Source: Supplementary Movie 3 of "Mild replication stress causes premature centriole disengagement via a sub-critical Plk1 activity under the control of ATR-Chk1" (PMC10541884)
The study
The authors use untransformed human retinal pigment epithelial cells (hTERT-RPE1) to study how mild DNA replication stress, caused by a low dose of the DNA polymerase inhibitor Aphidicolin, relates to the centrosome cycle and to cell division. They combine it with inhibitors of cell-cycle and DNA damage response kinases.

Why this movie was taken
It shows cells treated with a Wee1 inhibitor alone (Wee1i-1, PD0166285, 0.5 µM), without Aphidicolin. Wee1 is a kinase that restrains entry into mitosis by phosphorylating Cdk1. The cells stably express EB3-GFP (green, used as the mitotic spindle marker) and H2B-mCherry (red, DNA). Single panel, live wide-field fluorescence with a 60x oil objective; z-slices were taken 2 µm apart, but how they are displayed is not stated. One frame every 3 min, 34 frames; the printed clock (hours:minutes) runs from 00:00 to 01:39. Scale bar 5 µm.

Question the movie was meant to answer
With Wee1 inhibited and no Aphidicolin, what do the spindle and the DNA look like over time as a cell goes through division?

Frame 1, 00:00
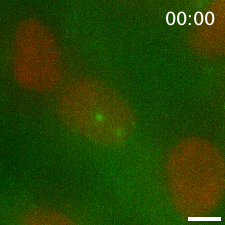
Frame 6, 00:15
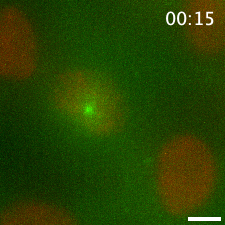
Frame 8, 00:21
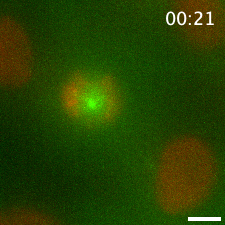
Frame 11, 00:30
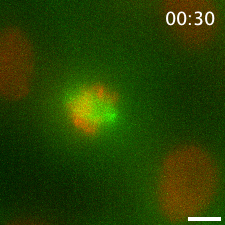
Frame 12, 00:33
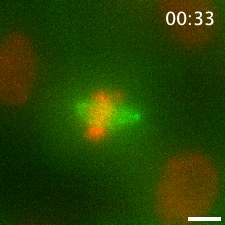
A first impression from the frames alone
Only one pole is visible at envelope breakdown; bipolarity appears about 12-15 min later. Frames: one bright EB3 aster sits inside the chromosome ring from 00:18 to 00:27. A second, fainter pole appears at 00:30 and both half-spindles are clear at 00:33. Known: RPE1 centrosomes can separate before envelope breakdown (prophase route) or after it, and Wee1 loss raises Cdk1 activity, which could let chromosomes enter mitosis before centrosomes are apart. Inference: a spindle standing on end and then tilting explains the quick step at 00:30-00:33, but a truly monopolar start rescued by late kinesin-5 separation fits too. The second reading bears directly on uncoupling of the centrosome and chromosome cycles.

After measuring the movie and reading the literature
One spindle pole seen first, perhaps viewed end-on
In one drug-treated human cell only one spindle pole can be picked out as the nucleus breaks down, but two separated spots were visible 18 minutes earlier, so the spindle may have been standing on end; the movie alone cannot rule out poles that moved apart late.

The test that would settle this, looking through the z-slices for a second pole, cannot be run on the movie. What follows concerns one cell.

Seen: from 00:03 to 00:21 one compact EB3 focus dominates (SNR 29-45). A weaker second focus emerges about 00:27, and the EB3 body lengthens from 5.5 to 9.9 um between 00:27 and 00:33. The first reader's timing holds.

Also seen, and missed by the first reader: at 00:00 there are two foci 3.8 um apart, the second dimmer and wider, as if out of focus. The paper's Fig. 3A prints the same frame. Another faint focus further off follows the neighbour nucleus and is probably that cell's centrosome. So the puzzle is a second pole that disappears and returns.

Inferred: the poles lay at different heights and the young spindle was seen nearly end-on before tipping flat. The EB3 body keeps its width while doubling in length. The chromosome mass keeps its long axis while its short axis shrinks and its hollow centre closes. One pole is at first dimmer. In DMSO Movie 1 one of two widely spaced poles is undetected in frame 1 and strong by frame 4, so a missing focus here is weak evidence.

Several measurements went against this. Chromosome narrowing also occurs in DMSO and in Movie 4. A hollow chromosome loop appears in Movie 5 while both poles lie in the plane. End-on brightness is not raised, EB3 was still accumulating, and no blurred partner was found in frames 2-6. I lowered the tilt reading to about 60%.

Late separation stays at about one third. Separation is reversible, and centrosomes can return to a central place under the nucleus (PMC7262599). Movie 5, the same Wee1 inhibitor plus Aphidicolin, shows a close pair opening from 3.3 to 6.4 um within 6 min. Movie 6, with the other Wee1 inhibitor, does not.

Across the movies, 0 of 5 others repeat the single-focus sequence, one resembles it in part, and the only other Wee1-only movie starts too late. Neither mechanism nor a Wee1 effect is tested.

The paper shows the sequence in Fig. 3A but scores only multipolarity, unchanged by Wee1 inhibition alone. Both early and late centrosome separation are known. What remains new is an unmeasured question: whether Wee1 inhibition shifts the balance between them. A real appearance, of low interest.

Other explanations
RIVAL 1, centrosomes close at envelope breakdown, separated afterwards, presumably by kinesin-5 (about 33%; motor untested). For: compact single focus of 0.75-1.18 um FWHM in frames 2-6; points a-e above; Movie 5, 1 cell with the same Wee1 drug plus Aphidicolin, has foci 1.7 um apart at frame 1, merged or close through frame 8, then 3.3, 4.4, 6.4 um at frames 9-11 as DNA condenses (the top entry in that list is the scale bar). Separation is reversible with congression under the nucleus (PMC7262599), so frame 1 does not exclude re-approach. Against: two foci 3.8 um apart at frame 1 would have to close within 3 min; unequal pole focus; constant EB3 width.
RIVAL 2, second pole dim or out of the displayed plane with little tilt (about 5%). For: a DMSO pole is lost this way. Against: no candidate found in frames 2-6.
RIVAL 3, one centrosome only, second pole acentrosomal (about 2%). Against: two discrete similarly bright poles at frames 14-18, two foci at frame 1.
CAUSE: a Wee1 effect is untested. 1 Wee1i-only cell with prophase on film and 1 DMSO cell cannot support one.

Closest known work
Nearest, PMC7262599 (opened, passages): separation can occur in prophase or prometaphase, is reversible, and centrosomes congress to a central position beneath the flat nucleus; U2OS cdk1as live, RPE-1 fixed. Same: focus over the nucleus, possible re-approach, late separation as a known route. Differs: no Wee1 inhibitor in the passages read. What is left as new is only whether Wee1 inhibition makes late separation more common, which this movie does not test.
PMC10791920 (opened, passages): 3D tracking; RPE-1 centrosomes go to opposite sides of the nucleus on its shortest axis before envelope permeabilisation. Same cell type; supports separated poles. Differs: untreated, micropatterned; a vertical axis here is my inference.
PMC9393730 (opened, passages): RPE-1 spindle-length phases and Eg5 need in prophase; no Wee1.
PMC8014196 (opened, one passage): review of prophase centrosome positioning.
PMC4490568, PMC10140047, PMC5650293 (openings only): Tiam1/Pak and BICD2 in centrosome separation; Wee1 inhibition and mitotic arrest.
Ten searches of titles and abstracts gave no measurement of inter-centrosome distance at envelope breakdown under Wee1 inhibition.

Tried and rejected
Two-unresolved-centrosome fit: frames 2-6 focus FWHM 0.75-1.18 um, like most single metaphase poles; pairs closer than about 0.5-1 um not excluded.
Blurred second focus, three scales, frames 1-8: recovers frame 1, otherwise only the halo of the main aster.
Peripheral focus as the missing pole: rejected, it tracks to the neighbour nucleus.
Hollow ring as proof of end-on view: tested on four other movies and withdrawn as proof, since Movie 5 has a loop with poles in plane. The automatic index fragments in Movie 5 frames 11-13, so that movie was judged by eye.
EB3 conservation: inconclusive, EB3 also rises in DMSO (106 to 719, frames 5-9).
Movie 4 pole foci: unstructured, SNR about 10-16, unusable.
Projected elongation of about 2.7 um per 3 min: fits either reading.

